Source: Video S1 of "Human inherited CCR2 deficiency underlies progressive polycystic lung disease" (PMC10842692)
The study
The authors study children with lung disease and recurrent infections who carry variants in both copies of CCR2, a receptor for the chemokine CCL-2, and test what the variants do to their blood monocytes.

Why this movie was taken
It is one of a pair of live-cell migration recordings, one of monocytes from a healthy control and one from a patient (P2). This one is probably the control, but that is not certain. CD14+ monocytes with stained nuclei (probably the red signal; dye not named) were put into the wells of a fibronectin-coated PDMS microdevice that confines them in two dimensions. Medium with 20 ng/mL CCL-2 was added to wells just before imaging. The grey background is transmitted light; the regular array of small circles is not named in the text. Single panel, 10X objective, one image every 1.5 min; no clock or scale bar, and the gradient direction is not stated.

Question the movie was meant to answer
How do these monocytes move when exposed to a CCL-2 gradient, and does their movement have a preferred direction?

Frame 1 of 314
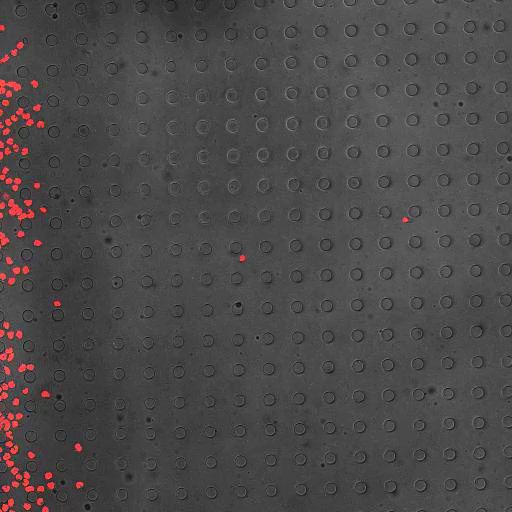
Blood monocytes find inflamed tissue partly through CCR2, a Gi-coupled receptor that senses CCL-2. In other work, uneven receptor occupancy across the cell biases Rac- and PI3K-driven actin assembly toward the side with more chemokine, while myosin II contracts the rear. Here CD14+ monocytes crawl in a thin, fibronectin-coated space, where integrins can grip the coating and confinement can add traction. The regularly spaced circles are probably PDMS pillars holding up the roof, and so obstacles the cells must pass. The stained nuclei report each cell's position, but not its leading edge.

At the start, nearly all the monocytes are crowded along one margin, probably beside their loading well, and the pillar field is almost empty. A few cells lie just ahead of the crowd and two sit far inside; they may have been carried there during loading, since one frame cannot show migration. Many nuclei are compact and some look indented or curved, as is typical of monocytes.

Over nearly eight hours, the recording will test whether CCL-2 directs these cells. Because they start on one side, random crawling alone would also spread them into the empty space. Chemotaxis would need individual tracks that keep a consistent heading, including those of cells already away from the crowd.

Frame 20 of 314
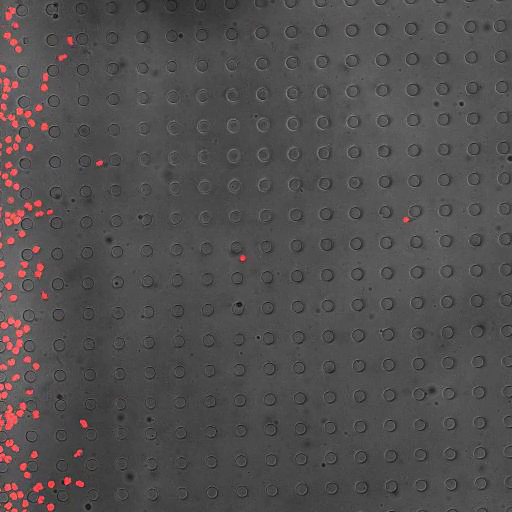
Over about 28 minutes the monocytes show that they can crawl, but they have not yet moved as a group. Most shuffle and rearrange within the crowd, while a few break out. One at mid-upper level leaves and keeps heading into the field, covering slightly more than one pillar spacing in about nine minutes, a pace that fits active, actin-driven crawling. Two or three others advance near the upper end of the margin.

Headings are still mixed. The lone cell ahead of the crowd lingers beside a pillar, then turns back toward the margin, and the lower scouts wander with little net gain. This fits a weak or still-forming CCL-2 gradient, or random crawling away from a dense source.

The two cells deep in the field stay put, so bulk flow is an unlikely cause of the advance. They support the idea of placement during loading, and are probably non-motile or dead, making them poor tests of direction.

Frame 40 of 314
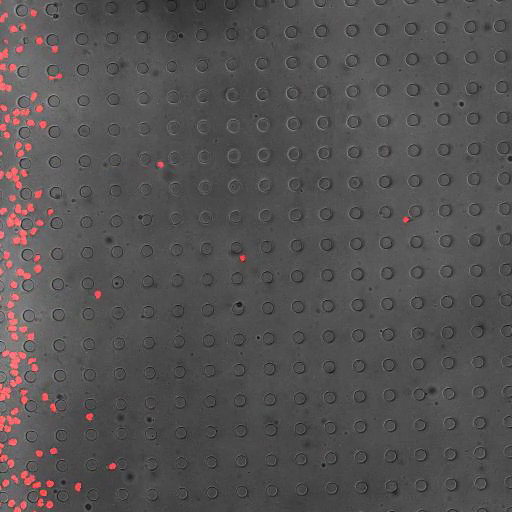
The monocytes are still escaping one at a time, with most of the population staying at the margin. The mid-upper leader gained about two pillar spacings in 30 minutes, nearly all in the first half, then almost stalled between pillars. That run-and-pause pattern probably reflects actin-driven polarity that weakens and must be rebuilt, though contact with the pillar could also slow it.

A mid-lower cell wandered along the edge of the crowd, then broke into the field, covering most of a pillar spacing in its last few minutes. A cell near the lower end advanced more steadily, by about one spacing.

Other scouts gained no ground: one lower cell dithers beside a pillar, another slides along the margin, and at the upper end at least one appears to fall back. So motility is clear, but a shared heading is not. Brief persistent runs alone could carry these few cells outward, and any CCL-2 bias is still weak or not yet established. The two deep cells remain immobile, again arguing against flow.

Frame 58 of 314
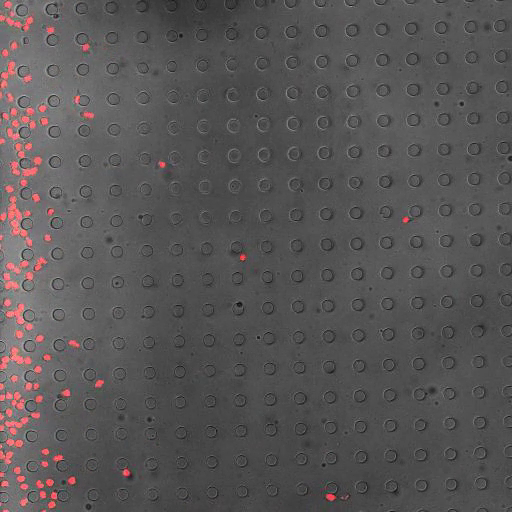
The monocytes now differ sharply in persistence. One enters at the lower edge of view and runs almost straight away from the margin, covering nearly five pillar spacings in about 22 minutes with no clear pause. Such a run needs stable front-rear polarity, and the two deep cells stay fixed, so flow does not explain it. CCL-2 sensing through CCR2 could be holding its front in place, but one cell could also be intrinsically persistent.

The other scouts do not share its heading. The mid-lower cell that had broken out turns and runs about two spacings alongside the crowd, then back toward it. Near both ends of the margin, cells advance roughly one to two spacings and then retreat. A few others emerge at the upper end, while most stay in the crowd.

The mid-upper leader barely moves for the full 27 minutes, so my "run-and-pause" reading now looks more like prolonged arrest. Population-wide directional bias is still not evident after 85 minutes.

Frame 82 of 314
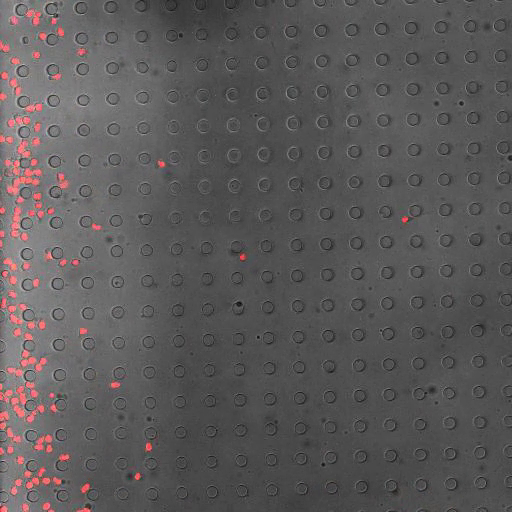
Persistence and direction come apart in these monocytes: some hold polarity for a long time, but along different headings. The runner near the lower edge goes on for another four or five pillar spacings in about 24 minutes, slowing once before leaving the view. Meanwhile an upper scout apparently travels three to four spacings alongside the crowd, so long runs do not by themselves show attraction toward the field. Stable front-rear polarity, with actin pushing in front and myosin contracting behind, would produce either path.

Lower down, one cell advances nearly two spacings and then gives most of that back, while another, after hesitating, gains about one and a half. The mid-lower scout mostly dithers.

The mid-upper leader remains arrested, resembling the two deep cells; it has probably lost polarity, stuck firmly or been damaged. Most cells still shuffle in the crowd. At two hours, any CCL-2 bias remains unproven, perhaps because the gradient here is shallow.

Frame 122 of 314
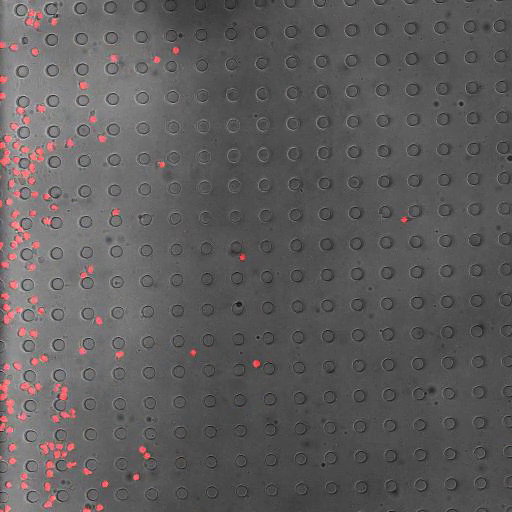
The monocytes are now leaving the crowd in greater numbers: by about three hours, roughly twice as many mobile cells lie beyond the second pillar column as an hour earlier. Upper cells fan out several abreast, with two gaining about two pillar spacings in 20 minutes and then halting or slipping back, and a lower group packs around pillars just ahead of the margin.

Two mid-lower cells go furthest. One drifts back toward the crowd, turns, runs about two spacings inward, then holds still for its last 20 minutes. The other covers roughly four spacings in 20 minutes, then bends to run alongside the margin. Another, perhaps the earlier runner, re-enters at the lower edge and leaves on the far side.

This broader escape could mean CCL-2 now biases actin assembly toward the field, or that more cells have become motile and spread from a dense source. Turns and arrests far from neighbours suggest any guidance is weak. The arrested upper leader and deep cells remain fixed, again arguing against flow.

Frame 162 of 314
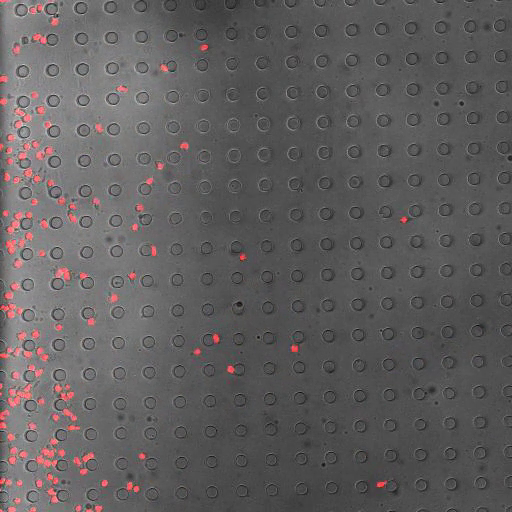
By about four hours, the monocytes are spreading deeper, with roughly twice as many beyond the fourth pillar column as an hour ago, and several now filling the mid-level gap. Their headings still do not converge: beyond the crowd, as many paths end clearly nearer to it as further away. One cell enters from the far side and crawls toward the crowd for nearly four pillar spacings in 30 minutes, then turns and runs over three spacings alongside it. It may be the cell that left there earlier. Sustained polarity that swings through a right angle resembles a persistent random walk more than steady CCR2 guidance, though a shallow or uneven CCL-2 gradient could allow it.

The foremost mid-lower cell also turns back toward the crowd, then makes one wide circuit past a deep cell, ending only about one spacing further in. Two others reach the stalled mid-lower cell, linger near it and separate, perhaps a chance encounter. Outward spread from a dense source can therefore explain much of the advance. The deep cells and upper leader remain fixed, so the reversals are not flow.

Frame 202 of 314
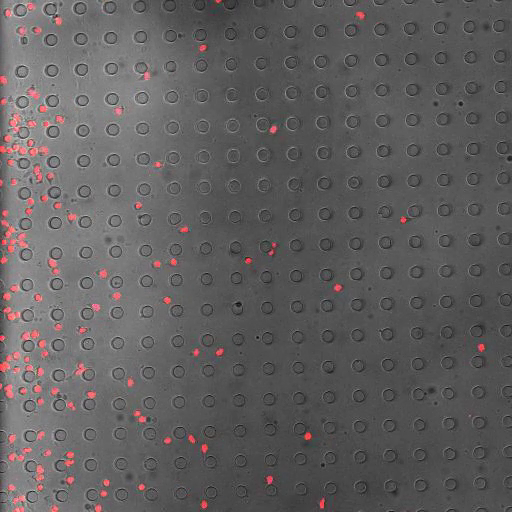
The monocytes' longest runs now mostly share a heading, away from the crowd, which strengthens the case for CCL-2 guidance over my earlier random-walk reading. Among well-separated moving cells beyond the crowd, about seven in ten short movements point outward, up from six in ten. The foremost mid-lower cell stops circling and covers about six pillar spacings in 30 minutes before apparently leaving. Another follows nearly straight for about nine in roughly 40 minutes, and a third covers about five. Near the upper end, one apparently crosses five or more spacings in 20 to 25 minutes. Mobile cells past mid-field rise from about two to nine, and the lower clusters loosen. One runner's nucleus bends into an arc around a pillar as the cell squeezes by.

CCR2 signalling is probably keeping actin assembly on one side of these cells, perhaps because the gradient has steepened or they have reached a steeper part. However, any far front is enriched for outward-moving cells, so randomness is not excluded.

Several cells stay arrested, including the upper leader and one deep cell. The other deep cell shifts by about a quarter of a pillar spacing as a runner passes, probably from a nudge, so it is not firmly anchored.

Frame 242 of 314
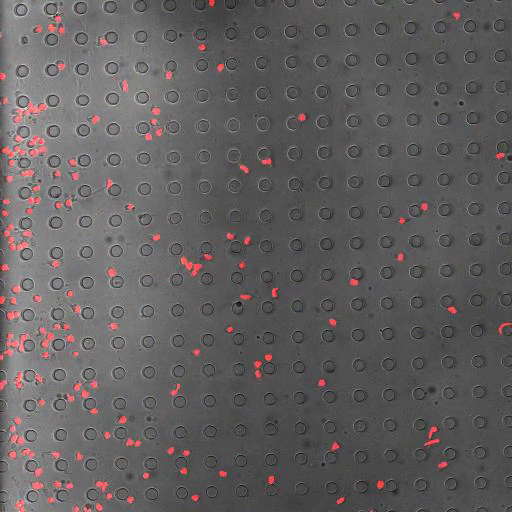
By six hours the monocytes' outward bias is broader, involving cells along the whole length of the margin rather than a few runners. The foremost cell of the last frame leaves within minutes, and three behind it each go on for roughly five to six pillar spacings in 15 to 35 minutes. Then about eight cells, strung out abreast, cross a further three or four spacings in about 20 minutes. Mobile cells past mid-field more than double. Among well-separated moving cells, about nine in ten movements now point outward, and paths are straighter than before; one lower cell that runs two to three spacings back toward the crowd is an exception. CCR2 guidance therefore now looks more likely than random spread, though the dense source still favours outward movement and the gradient direction is unknown.

Further back, cells gather in loose groups of three to five, perhaps chance traffic or local signals. Some deep nuclei stretch or curve, so these cells are probably squeezing their nuclei past obstacles.

The upper leader, arrested for nearly five hours, shifts only when another monocyte touches it at about 5.7 hours, and the two nuclei then move off side by side. The mid-field deep cell is displaced during a similar contact. Both are probably passive, pushed or towed by neighbours. The other deep cell and one near the upper end stay fixed, again arguing against flow.

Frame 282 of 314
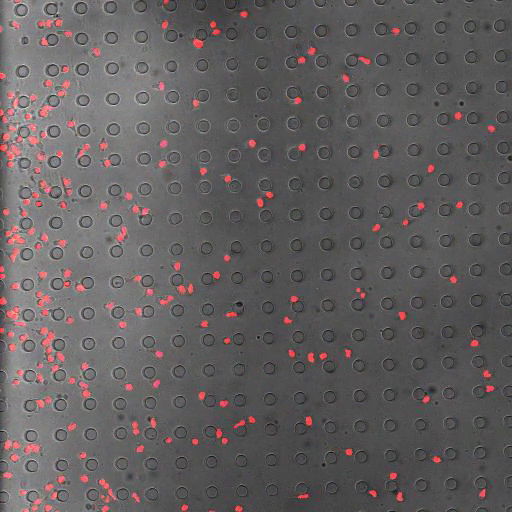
The monocytes invade in larger numbers, with cells past mid-field rising from about two dozen to nearly forty over this hour, but their heading is looser than in the hour before. One upper cell crosses about six pillar spacings in 30 minutes, while about 26 crossings of mid-field go outward and four go back. Among well-separated moving cells, the outward share slips from about nine in ten to just over eight, and one far cell turns, retreats about two spacings and then heads out again. CCR2 guidance remains plausible, but cells that turn deep in the field are not following a strong cue. A flatter gradient or more encounters between cells could explain this. The margin stays crowded while the total in view grows, so the well is probably resupplying it, which would also keep driving outward spread.

One loose mid-level group breaks up within about 10 minutes, favouring chance traffic, but a lower-middle group lingers for roughly 50 minutes, so local adhesion or signals remain possible. The cell fixed near the upper end leaves its place only as neighbours touch it. Nearby, a nuclear mass with over one and a half times the usual area travels as one unit, perhaps a monocyte carrying or engulfing an immobile cell; two overlapping nuclei would look the same.

In other work CCR2 takes up CCL-2 and recycles [PMC3355119]; that could help these cells keep sensing for hours, and perhaps reshape the gradient. One deep cell remains fixed, again arguing against flow.

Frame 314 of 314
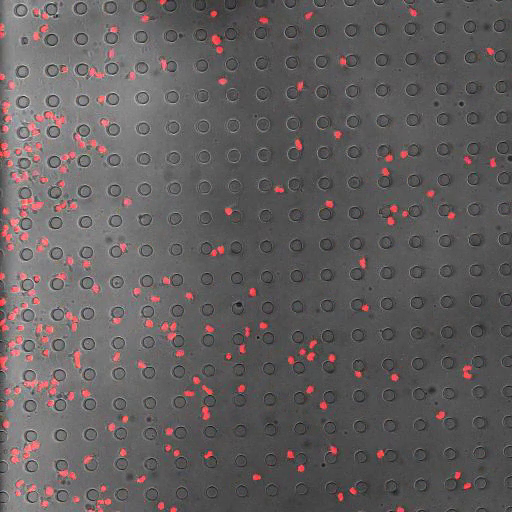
The monocytes still crawl outward one by one, but the number past mid-field rises only slightly, from nearly forty to about forty-five in 48 minutes. Entry is nearly balanced by exit: net crossings of mid-field, about 17, roughly match the cells that leave at the edges beyond it.

Headings keep loosening. About three in four movements of well-separated cells point outward, and one cell well past mid-field apparently drifts back about four pillar spacings in 40 minutes, although it passes close to others. In the upper-middle region, cells have moved deeper without being replaced: fewer than half remain in the band just beyond the still-crowded margin, while a dozen or more lie further out. Directed runs could leave such a gap, but so could an uneven supply from the well. The lower field keeps filling. Loose groups there and at the upper end still form around pillars, with apparently changing membership, favouring traffic over stable adhesion.

The last fixed deep cell, in place for over seven hours, shifts about a third of a spacing while others crowd against it and then stays, again as if pushed rather than crawling.

Over nearly eight hours, these cells shift from wandering to a mostly outward bias, which then weakens somewhat. That is consistent with CCR2 sensing of CCL-2, but proof would need a known gradient direction and a no-gradient control.

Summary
CD14+ monocytes probably crawl here by combining actin-driven fronts, myosin-contracted rears, and grip on fibronectin and the confining walls. In other work, CCR2 sensing of CCL-2 biases the front toward more chemokine [PMC3355119]. At the start the cells crowd one margin, probably beside their well. During the first two hours a few escape: some arrest, some turn back, and one runs nearly straight (about 85 minutes). By three hours more cells leave the crowd. At four hours as many paths end nearer the crowd as further away, so polarity outlasts any shared heading. Around five hours most long runs point away from the crowd, and by six hours cells do this along the whole margin, with about nine in ten movements of well-separated cells outward. That share then eases to about three in four by the end, with some reversals deep in the field. Nearly forty lie past mid-field at seven hours and about forty-five at 7.8 hours, when exit roughly balances entry. The margin stays crowded, suggesting resupply. Cells that stay fixed for hours beside moving ones argue against bulk flow; most shift only when a neighbour touches them.

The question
Partly answered. These monocytes move individually, mixing persistent runs with pauses and turns, and their net movement is away from the crowded margin. A preferred direction is weak early (frames 20–162), appears by frame 202, is strongest in frames 202–242, and loosens in frames 242–314. Aligned runs that outnumber returns favour chemotaxis, but cells supplied from one side would spread outward anyway, and any far front is enriched for outward movers. In the paired recording, probably the patient's, cells spread from the opposite edge, more of them hold still, and the outward share also rises late, to about eight in ten. Outward spread with a late rise is therefore not peculiar to this movie. It cannot show that CCL-2 or CCR2 causes the bias: the gradient direction is unstated, there is no gradient-free comparison, and which recording is the control is uncertain.

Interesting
1. Shared heading appears only after about four to five hours and peaks near six, although cells can crawl early. The gradient may form slowly and later flatten, cells may change state, or CCR2 uptake of CCL-2 may reshape it. The rise and partial fall are fairly clear, their cause unknown. Image a tracer of similar size to CCL-2, pre-form the gradient, or block CCR2 uptake.

2. Some deep nuclei become rod-like or curve around pillars (frames 193–196, 242), and one stretches into two lobes (frames 200–201), so the nucleus may limit passage through confinement. The shapes are clear, a speed cost is a guess. Vary channel height or lamin A/C and measure speed and survival.

3. The upper leader, arrested from about one hour, moves off at about 5.7 hours only after another cell touches it (frames 231–240), and other immobile cells are also displaced on contact. This suggests passive, perhaps dead, cells that are pushed or towed rather than repolarised. A large nuclear mass later moves as one unit (about frames 256–284), so a monocyte may even carry or engulf such a cell. The contacts are clear; engulfment is a guess, because nuclei may simply overlap. Repeat with viability and membrane reporters at higher magnification.

